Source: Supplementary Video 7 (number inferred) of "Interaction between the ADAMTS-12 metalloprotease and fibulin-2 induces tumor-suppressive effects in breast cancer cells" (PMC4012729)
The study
The authors make stable lines of two human breast cancer cell types, MCF-7 (poorly invasive) and MDA-MB-231 (highly invasive), producing ADAMTS-12, fibulin-2, both or neither (empty vector), and compare their behaviour in several assays. The parental cells make neither protein.

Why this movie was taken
It is one condition of a migration assay (Radius 24-well kit) comparing the four MCF-7 lines in uncoated wells and in wells coated with matrix proteins. Here MCF-7 cells producing ADAMTS-12 alone are on type-I collagen. Single panel, greyscale time-lapse on a Zeiss Axio Observer; no fluorescent marker is mentioned. The authors measured the area covered by cells, with MCF-7 results taken at 24 h. Frame interval, exact movie duration and scale are not given, and no clock is printed.

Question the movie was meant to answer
How, and how far, do MCF-7 cells producing ADAMTS-12 alone move into the open area on type-I collagen?

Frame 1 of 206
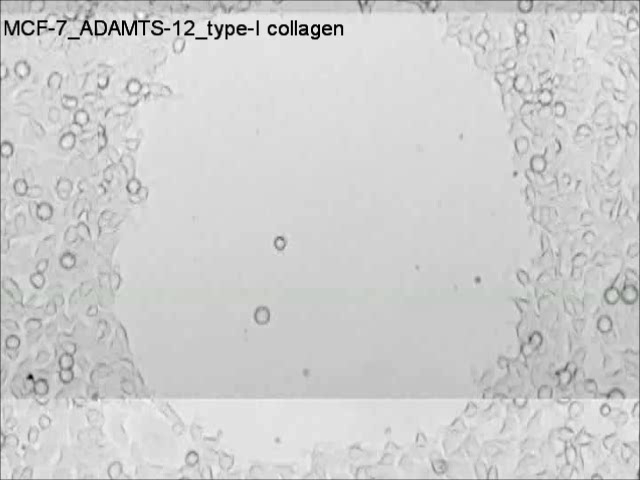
MCF-7 cells are luminal breast cancer cells that usually keep E-cadherin junctions, so they tend to advance as a cohesive sheet, with edge cells extending lamellipodia and pulling on neighbours. On type-I collagen, they would grip the matrix mainly through integrins such as α2β1, and speed depends on how adhesion, traction and cell-cell contact are balanced. This line also secretes ADAMTS-12, a metalloprotease that could alter the matrix or cell-surface proteins. It makes no fibulin-2, so the movie tests the protease without that partner. In the Radius assay a removable gel spot keeps cells off a disc, so the margin is released without the cell damage of a scratch.

Here the population surrounds a nearly empty disc and has barely begun to enter it. Many cells are already flat and spread, with faint, thin outlines, so the collagen supports adhesion. Others are round and refractile, singly or in pairs; these are probably loosely attached or in mitosis, which one frame cannot separate. The margin is uneven, and a few edge cells are elongated or pointed toward the gap, possibly early protrusions, but there is no continuous advancing lamella. Two isolated round cells in the opening are unspread and are probably strays rather than migrants.

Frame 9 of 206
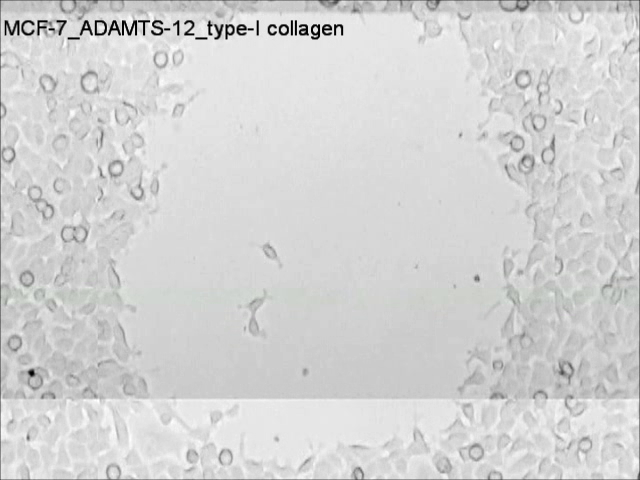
The cells are now gripping the collagen and starting to move, though the front has gained less than one cell width on average. Behind the margin, cells have flattened into a closer mosaic, consistent with continued integrin-based spreading and contact formation. At the margin, individual cells send narrow, pointed processes into the opening, and a few at the upper left lean out ahead of their neighbours. Probably these free edges, released from contact, are where actin-driven protrusion is favoured; a broad shared lamella is still missing.

Cell division also contributes. Behind the left margin, at least two large round cells each become a pair of smaller touching cells, so some of the refractile cells are mitotic. Not every touching pair is: one beside them forms when two neighbouring flat cells round up, each as large as the single round cell was before.

Both cells in the opening adhere: the larger divides and its daughters spread with thin processes, while the other elongates. The exposed surface therefore supports adhesion, but without a control line none of this can be credited to ADAMTS-12.

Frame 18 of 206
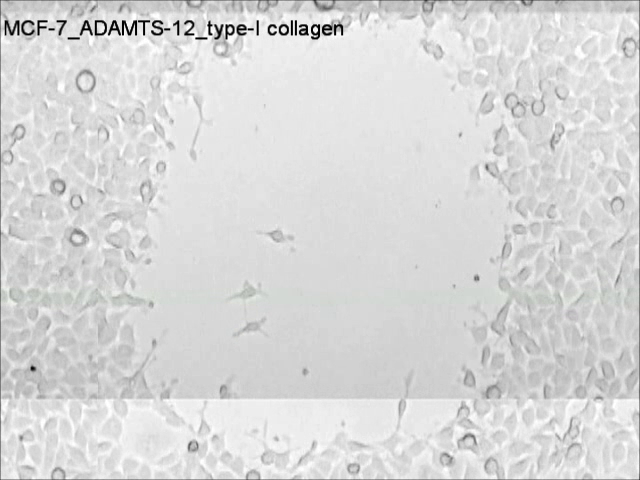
The edge cells are now probing the collagen one at a time while the sheet behind them creeps inward, so both side margins have narrowed the opening by about one cell width on average. Leaders at the upper left and lower margin stretch into spindles with long, thin processes. This shape suggests that they pull forward while their rears stay anchored to neighbours or matrix, perhaps through slow adhesion release or persistent cell-cell contacts. Probing is also reversible: one cell on the right reaches out, then ends up spindle-shaped along the margin. Fewer round cells remain behind the front and the mosaic is tighter, so spreading and crowding may be helping to push the edge.

The pair of large round cells behind the left margin does not separate like daughters. One shrinks to a crescent against the other, and a single thick-rimmed round body remains, so one cell may have entered, or slid over or under, its neighbour.

In the opening, the two daughters separate but stay joined by a fine strand, either a late cytokinetic bridge or a retraction fibre. The third cell rounds up and respreads without visibly dividing, so rounding here does not always mean mitosis. None of the three travels far, so protrusion is not yet giving persistent migration.

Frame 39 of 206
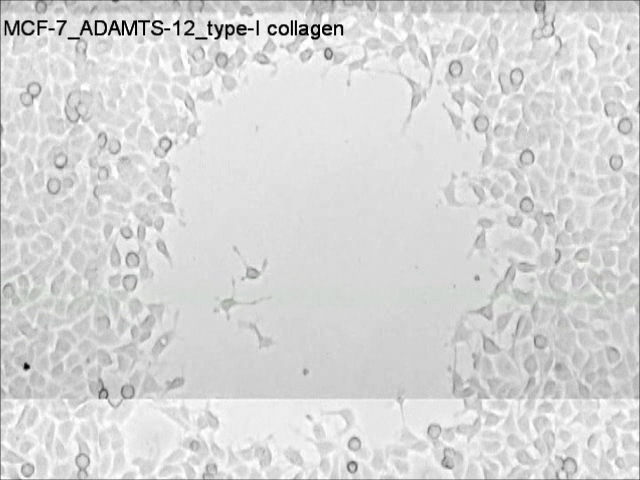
The sheet is now advancing as a loosely joined front: most of the margin has moved inward by roughly one to three cell widths, fastest along the middle of the right side and least at the lower right. Individual processes do not last. The long upper-left process shortens and the following edge catches up, while a thin spike lower on that side appears and is soon lost. This suggests repeated cycles of actin protrusion, adhesion and retraction rather than fixed leaders. On the right, stretched cells stay in contact while spaces open among them, so junctions probably hold while traction strains the edge.

Division continues: an unusually large round cell in the upper-left sheet splits into at least two bodies. Round cells are again common, so their earlier decline was not a lasting trend.

In the opening, the strand between the two daughters is lost early and they become independent cells. The third cell migrates to the upper daughter, climbs partly over it, moves off a little, rounds up, then respreads, apparently without dividing. Contact has not produced a tight island.

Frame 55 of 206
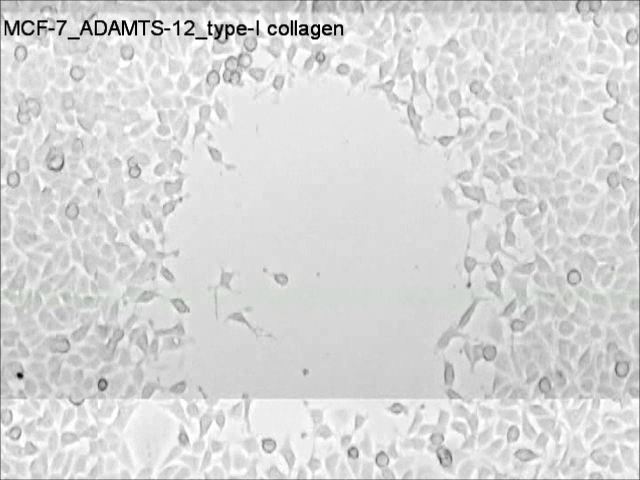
The sheet keeps closing on the opening through many short-lived leaders. The lower-left edge moves in by about one more cell width, and cells below have also narrowed the gap. Long processes from the left edge extend and disappear while the nearby margin still advances, supporting repeated protrusion and retraction. At the upper left one spindle cell now sits just ahead of the sheet with little visible contact, so cohesion is loose. On the right, stretched cells line up and gaps open behind them, probably because their traction outpaces filling from the rear.

Behind the lower-left edge, a round cell becomes a doublet and soon flattens, as expected for division. A large round cell deeper in the left sheet stays rounded throughout, with a bright ring set inside a larger, paler outline. One cell inside or on top of another would look like this; mitotic delay or cell death could also explain it.

The three isolated cells shift modestly. One rounds and respreads without visibly dividing, and they form no stable cluster, despite brief strand contacts.

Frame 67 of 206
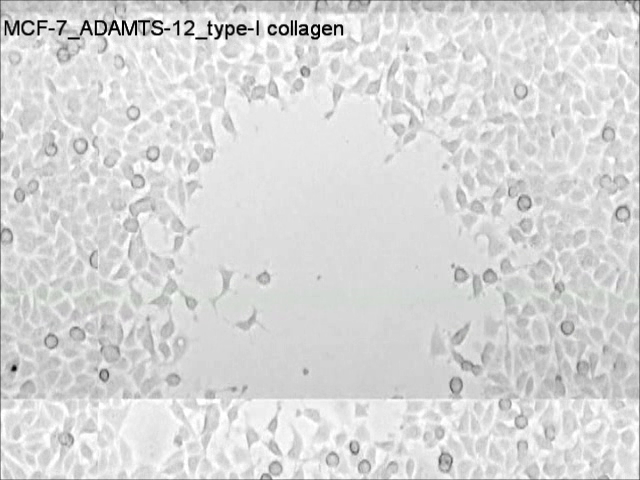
The sheet continues to close by traction from individual edge cells, and that traction now opens holes behind the front. Along the left margin, cells pull inward by about one cell width while a space opens and enlarges just behind them, leaving a thin arch of linked cells around it. Junctions there probably hold between some neighbours and yield between others. At the lower right, stretched cells have become more separate, with the space behind them now open to the gap, so this edge gains little. The top advances further, and new pointed cells lead at the upper right. About half of the open area visible at the start is now covered.

The spindle cell that stood ahead at the upper left is back among edge cells within a short time, so it did not escape as a lone migrant.

The large round cell deep in the left sheet elongates, splits into two bodies and both lose their refractile outline. That fits a late mitosis, but because a ring lay inside a larger outline before, one cell leaving another would look the same.

Among the isolated cells, one elongates then rounds again without dividing. The left edge is now close to the other two.

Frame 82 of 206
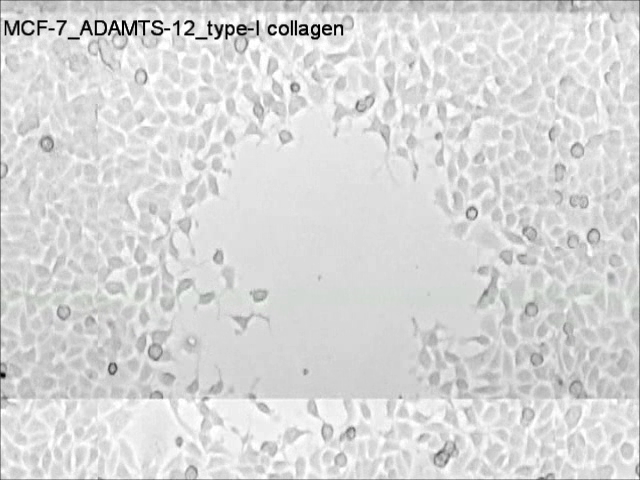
The sheet now repairs the hole its own traction opened. Along the left margin, the arch of linked cells collapses and the space behind it shrinks to almost nothing as cells converge from its borders; a round cell at its rim becomes a doublet, so division probably helps fill it. The lower-right edge likewise fills behind its leaders and advances, leaving a recess above it.

Cohesion still yields at the front: a left-edge cell touches the upper isolated cell through a long process, then stands free ahead of the sheet as a spindle and ends compact. Whether it will rejoin is unclear. The edge has nearly reached the isolated cells.

Deeper in the left sheet, three round cells in turn become doublets and flatten, so proliferation clearly adds cells alongside migration. One of the two bodies left by the large round cell there soon rounds up again with a dark rim and stays round, which a simple mitosis would not explain. A smaller, dark round cell lower in the left sheet stays unchanged throughout, and is possibly dying or arrested.

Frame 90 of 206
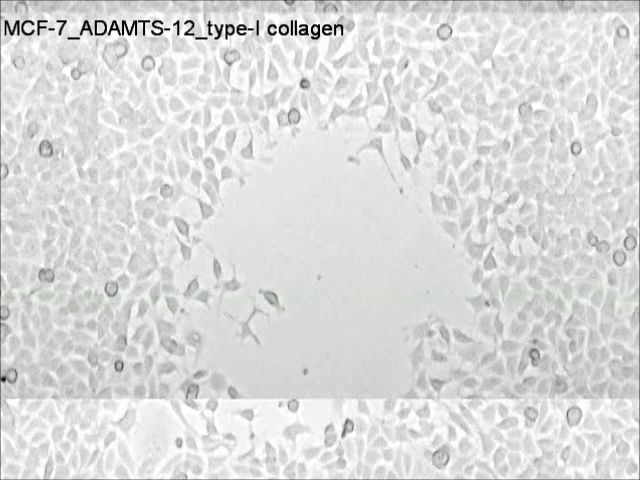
The left edge is now absorbing the isolated cells into a loose network. The cell that had broken free spreads, reaches back toward the margin on a long process, turns compact again and ends as a spindle close beside other edge cells. It neither escapes nor rejoins stably, so its contacts are probably weak or short-lived. The lower isolated cell becomes star-shaped and, with its neighbour, is linked by fine processes, though no compact island forms.

Just behind this edge, a hole reopens under an arch of stretched cells and then partly collapses, so the repair I described earlier was itself temporary. The holes do not slow closure: in this short interval the opening loses about an eighth of its remaining area, at least as fast as before. The right edge evens out somewhat, while an upper-right leader stretches a long process into the gap.

Division keeps supplying cells: the large round cell behind the lower-left edge and another deeper in the sheet each become doublets and flatten, while newly rounded cells appear nearby. The small dark round cell still does neither, favouring death or arrest over normal mitosis.

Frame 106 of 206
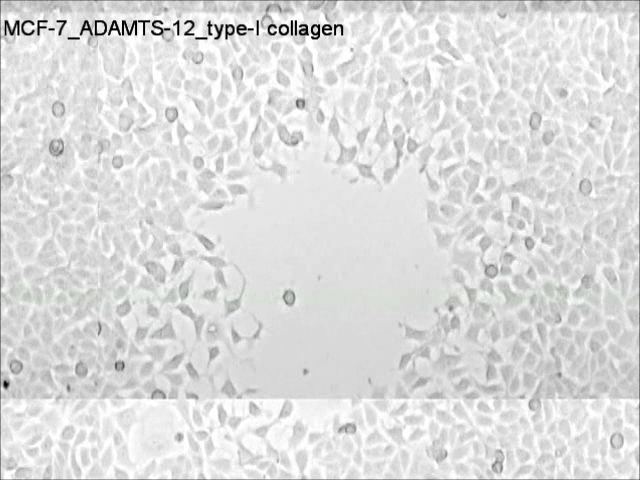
The sheet keeps closing the opening, but its left front now advances as an open network rather than a continuous edge. The star-shaped cell is itself drawn in: it holds its place while edge cells reach it, then bends into an arched leader with a second cell body beside it. Cells there stay joined by thin arched processes around several holes, so traction is probably pulling them forward faster than the rear can fill in.

One compact cell breaks its strand-like link with this network, drifts slightly inward, and alternates between round and spindle-shaped, ending round and alone. Contact with the advancing edge is therefore still reversible.

The right and lower-right edges advance by about one to two cell widths. At the upper right, the long process is lost while neighbouring cells move in, again without a fixed leader.

Along the upper-left margin, several round cells become doublets and then flatten, some close to the front. Yet a notch remains there, so added cells do not immediately become forward movement. The small dark round cell deeper in the left sheet still does not divide or spread.

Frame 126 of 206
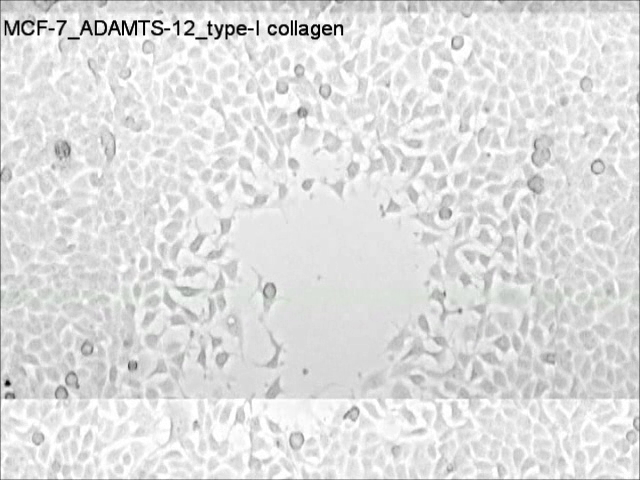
The sheet keeps closing the opening, but traction on the left finally breaks links between cells. Two leaders pull ahead of the network there and stay joined for a time by long, thin processes arching around enlarging holes. The outer link then parts, leaving both on the exposed collagen with open space behind them. The cells behind gain little ground, so the leaders' pull evidently exceeds what their contacts or the following cells can match.

The isolated round cell puts out short points, and the upper leader then reaches it and ends closely apposed. Given its earlier reversals, this need not be a stable junction.

The right edge advances most evenly, by about two to three cell widths, and the top by one to two. The upper-left notch largely fills, while a hole opens behind the top leaders too, so arching is not peculiar to the left.

Two round cells behind the left front become doublets and flatten. The small dark cell remains unchanged. In the upper-left sheet, the body that rounded up again after the large round cell split is still round and becomes mottled without dividing, possibly dying.

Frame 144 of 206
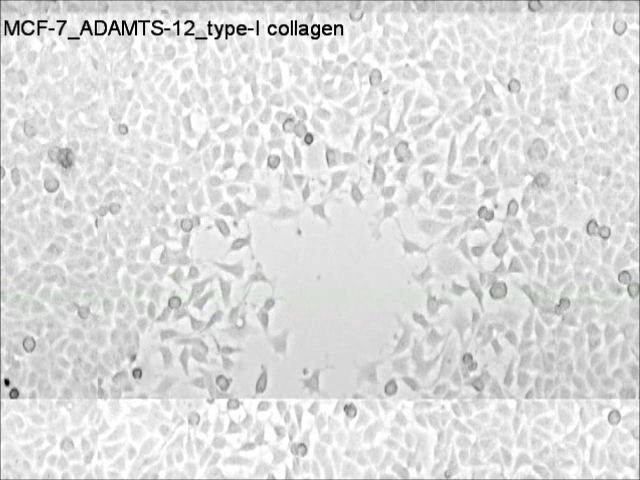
The sheet keeps closing by traction, and the isolated cell at its left front now divides. Round and pressed against the upper leader, it becomes a doublet; the pair flattens and separates into two small cells that stay side by side at the edge. Its long rounding was therefore at least partly mitotic. The upper leader spreads and arches above the daughters, and fine processes join them with following cells in a loop, while the lower leader regains a link to this group for a time. The broken link was therefore another reversible loss of contact, although the lower leaders still have gaps around them.

The lower margin advances most, as cells fill the bottom of the opening and new leaders point inward. The top gains about one to two cell widths: its hole is crossed and subdivided by stretched cells, then largely fills, while a broad, thin cell spreads along the upper-left edge, probably on a wide lamella. A small dark body behind the top front is carried inward, suggesting that rows behind the leaders move too. The right edge gains little.

Just behind the top front, a round cell becomes a doublet. The mottled cell in the upper-left sheet turns into a lumpy cluster, strengthening the case for death.

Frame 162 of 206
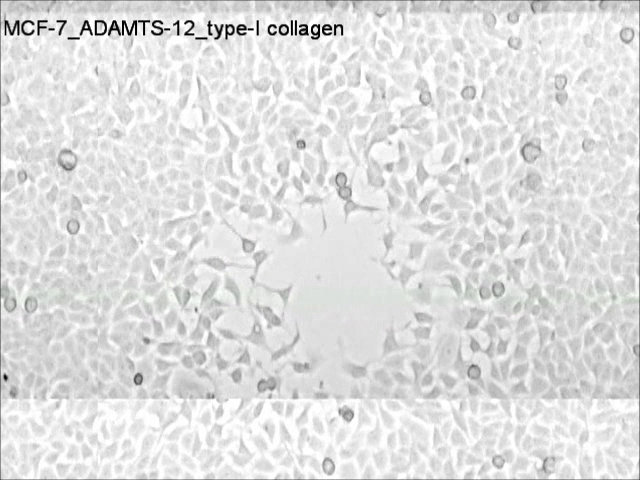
The sheet keeps narrowing the opening, gaining roughly one cell width on the left and right and one to two at the bottom, while the top gains little. On the left, leaders still advance by pulling on a stretched network: one cell extends toward the gap and becomes triangular, ending with a long process back to its neighbours, while two lower leaders briefly frame a hole. The loop I described as regained contact soon parts, and the two daughters from its division stay paired and stretch out beside each other.

From the border of the large hole above them, an edge cell becomes teardrop-shaped and crawls about two cell widths into the open space. Its rear tether lengthens as it goes, suggesting that its body moves faster than its rear adhesion releases. New holes also open behind the top front, again implying traction without enough filling.

Round cells at the upper-left, lower-left and lower-right margins become doublets, the first and last then flattening. The large round cell behind the right edge also divides after long rounding, so mitosis is still supplying the front.

The lumpy cluster deeper in the sheet becomes one smooth, pale-centred body, possibly a swollen dying cell, though engulfment remains possible.

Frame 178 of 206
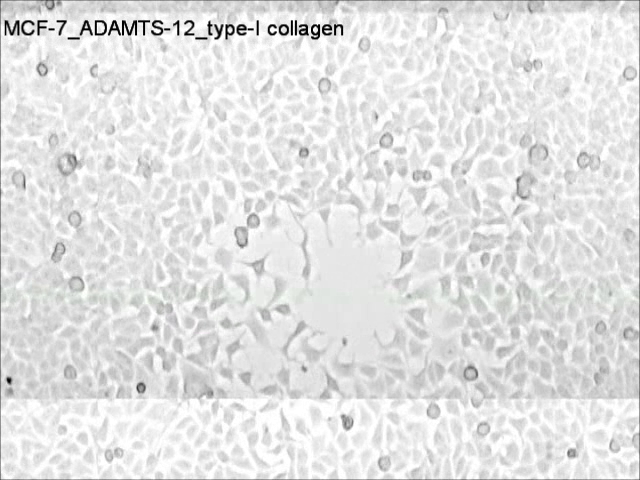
The sheet closes no more slowly than before, losing about two fifths of the remaining opening, with traction still stretching its left front into an open network. From the upper-left edge, one cell crawls into the opening as a thin spindle on a long process back to the margin, enclosing a large hole. The leaders below it shift and reshape, and one ends star-shaped behind this arch. Processes at the top change shape with little advance, although some spaces behind them fill.

The teardrop cell first retreats by about one cell width along its tether toward the margin, then rounds up, stays round and becomes two-lobed beside another round cell, so it is probably dividing. Its rear attachment had held, and probably drew it back as its front let go for mitosis. Behind the lower-left front, three more round cells become doublets, and at least two flatten, while the earlier pair at the top front spreads into elongated edge cells. Division thus supplies migrants but briefly takes leaders out of traction.

The pale-centred body deep in the sheet turns irregular again, favouring death.

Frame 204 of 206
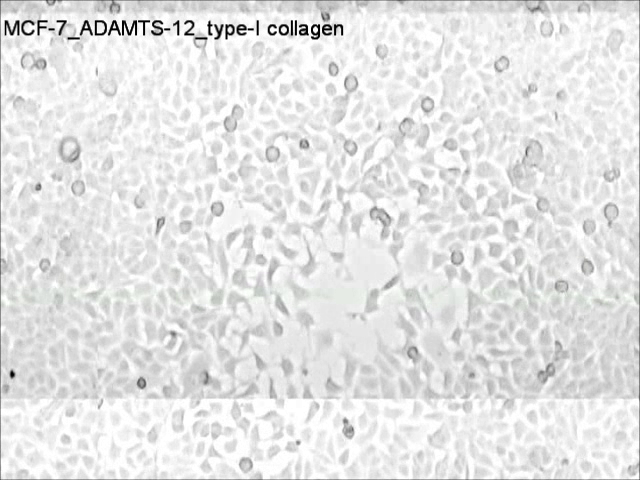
The sheet is still closing by traction from short-lived leaders, and division happens close to the front itself. Two right-edge cells crawl into the opening, one behind the other. The follower rounds up, moves against the leader and becomes a doublet of smaller cells; one daughter then stretches into a spindle on the exposed collagen, while the other cannot be told apart from the leader it touches. A migrating cell can thus divide and a daughter quickly regain adhesion. The upper-left spindle's long process shortens and disappears as neighbours catch up, and its large hole is subdivided and mostly filled. The top moves inward by one to two cell widths, while spaces widen behind the right-hand leaders.

The former teardrop cell and its neighbour each split into a pair and flatten into edge cells, supporting division. Round cells become more numerous behind the top and upper-right front, and several form doublets, probably a local cluster of mitoses.

The pale-centred body turns smooth again, so its earlier irregularity was weaker evidence for death than I suggested. The small dark cell is unchanged.

With the movie nearly over, the opening is much reduced but not closed; without controls, the protease's contribution remains unresolved.

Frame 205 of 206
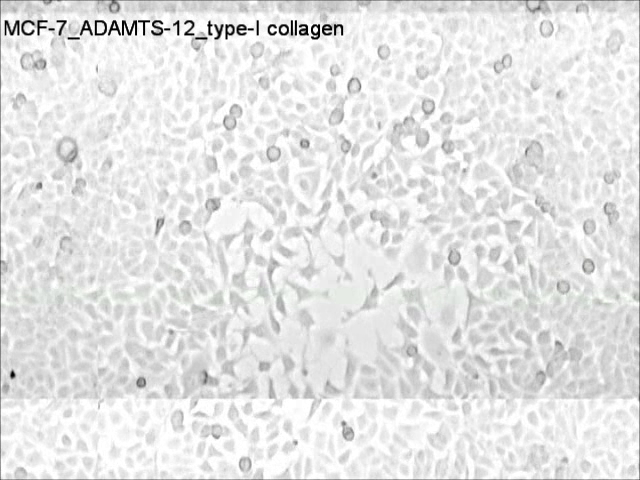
In this short step, division changes the sheet more than migration does. At least two round cells behind the top and upper-right front become doublets, and one beside them is replaced by a small group of paler bodies. This strengthens the case that the local cluster was mitotic. Just behind the top front, an earlier refractile doublet turns paler and flatter, so its daughters are probably regaining grip on the collagen before they can pull.

The front itself gains almost nothing. The star-shaped leader shifts slightly inward and its neighbour draws out long processes back to the edge, suggesting that both pull while still anchored. Behind the upper-left front, a hole under an arch of thin, stretched cells now looks more open, so the filling I noted there has not held. The spindle daughter and the leader beside it stay in the opening, the leader turning triangular with a longer process ahead of it and a new fine one.

The small dark cell is still unchanged, and the pale-centred body stays rounded. The opening remains narrowed but unclosed.

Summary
These MCF-7 cells close the opening by crawling on collagen as a loosely joined sheet, with division adding cells. No clock is printed, so times are frame numbers; every third frame repeats its predecessor, leaving about 137 distinct images. At frame 1 spread and round cells surround a nearly empty disc. By frames 9–18 single edge cells extend narrow processes, and by frame 39 most of the margin is advancing. No leader lasts: processes extend, shorten or disappear as neighbours catch up.

From frames 55–67, edge cells pull forward faster than the rear fills, opening holes under arches of stretched cells. Many of these fill and reopen (frames 82–90). Links to leaders on the left part by frame 126 and partly re-form by frame 144. Round cells repeatedly become doublets and flatten, including the isolated cell at the left front (frames 126–144) and one that crawled in from the right edge (frame 204). Less area is lost per frame late on because the margin is shorter, but the edge moves inward at a broadly similar pace from start to finish. At frame 205 the opening remains unclosed, crossed by spindle and star-shaped cells.

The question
The movie answers this partly. The "how" is clear: cells advance from all sides as a loose network led by short-lived, spindle or star-shaped leaders, with reversible contacts and no sustained lone escape from the edge (frames 55, 90, 126–144, 162). As for "how far", of the open area visible at the start about half is covered by frame 67, two thirds by frame 90, nine tenths by frame 162 and roughly 95% at the end (93–98%, depending on how the spaces between processes are counted). Without a scale or frame interval, I cannot give a speed or identify 24 h. Division and three isolated cells also contribute to coverage.

In the paper's matching movies on type-I collagen, measured the same way, the last frame shows about 83% covered for the empty-vector control, 67% for fibulin-2 alone and 56% for both proteins. This well therefore closed furthest. With one well per line, unequal starting openings and no uncoated wells examined, that cannot be assigned to ADAMTS-12.

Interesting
1. Holes open behind leaders, then fill or reopen (frames 67–90, 162, 205). Traction may exceed cell-cell adhesion or rear supply. I am sure of the holes, not their cause. Traction microscopy with labelled E-cadherin, comparing empty-vector and catalytically inactive ADAMTS-12 cells, would test whether the protease weakens junctions.

2. Cells divide within the front, and daughters become edge cells (frames 126–144, 178–204). One leader drew back along its rear tether before rounding (frames 162–178). Division may supply migrants while briefly removing leaders from traction. I am confident that division occurs, not of its share in closure. Nuclear-label tracking, with and without a division block, would measure that.

3. Some bodies may be cells inside cells. A large round cell deep in the left sheet shows a ring within a larger outline (frames 39–55), splits in two (frame 67), and one half rounds again, turns mottled and lumpy, then pale-centred (frames 82–205). Earlier, two touching round cells become one thick-rimmed body (frames 9–18). In adherent MCF-7 cultures entosis affects about 1.5–2% of cells, and the inner cell is usually degraded but sometimes leaves (PMC5624876). Abnormal mitosis or death remain possible. Two-colour membrane labels, a lysosome dye, a caspase reporter and ROCK inhibition could distinguish these.

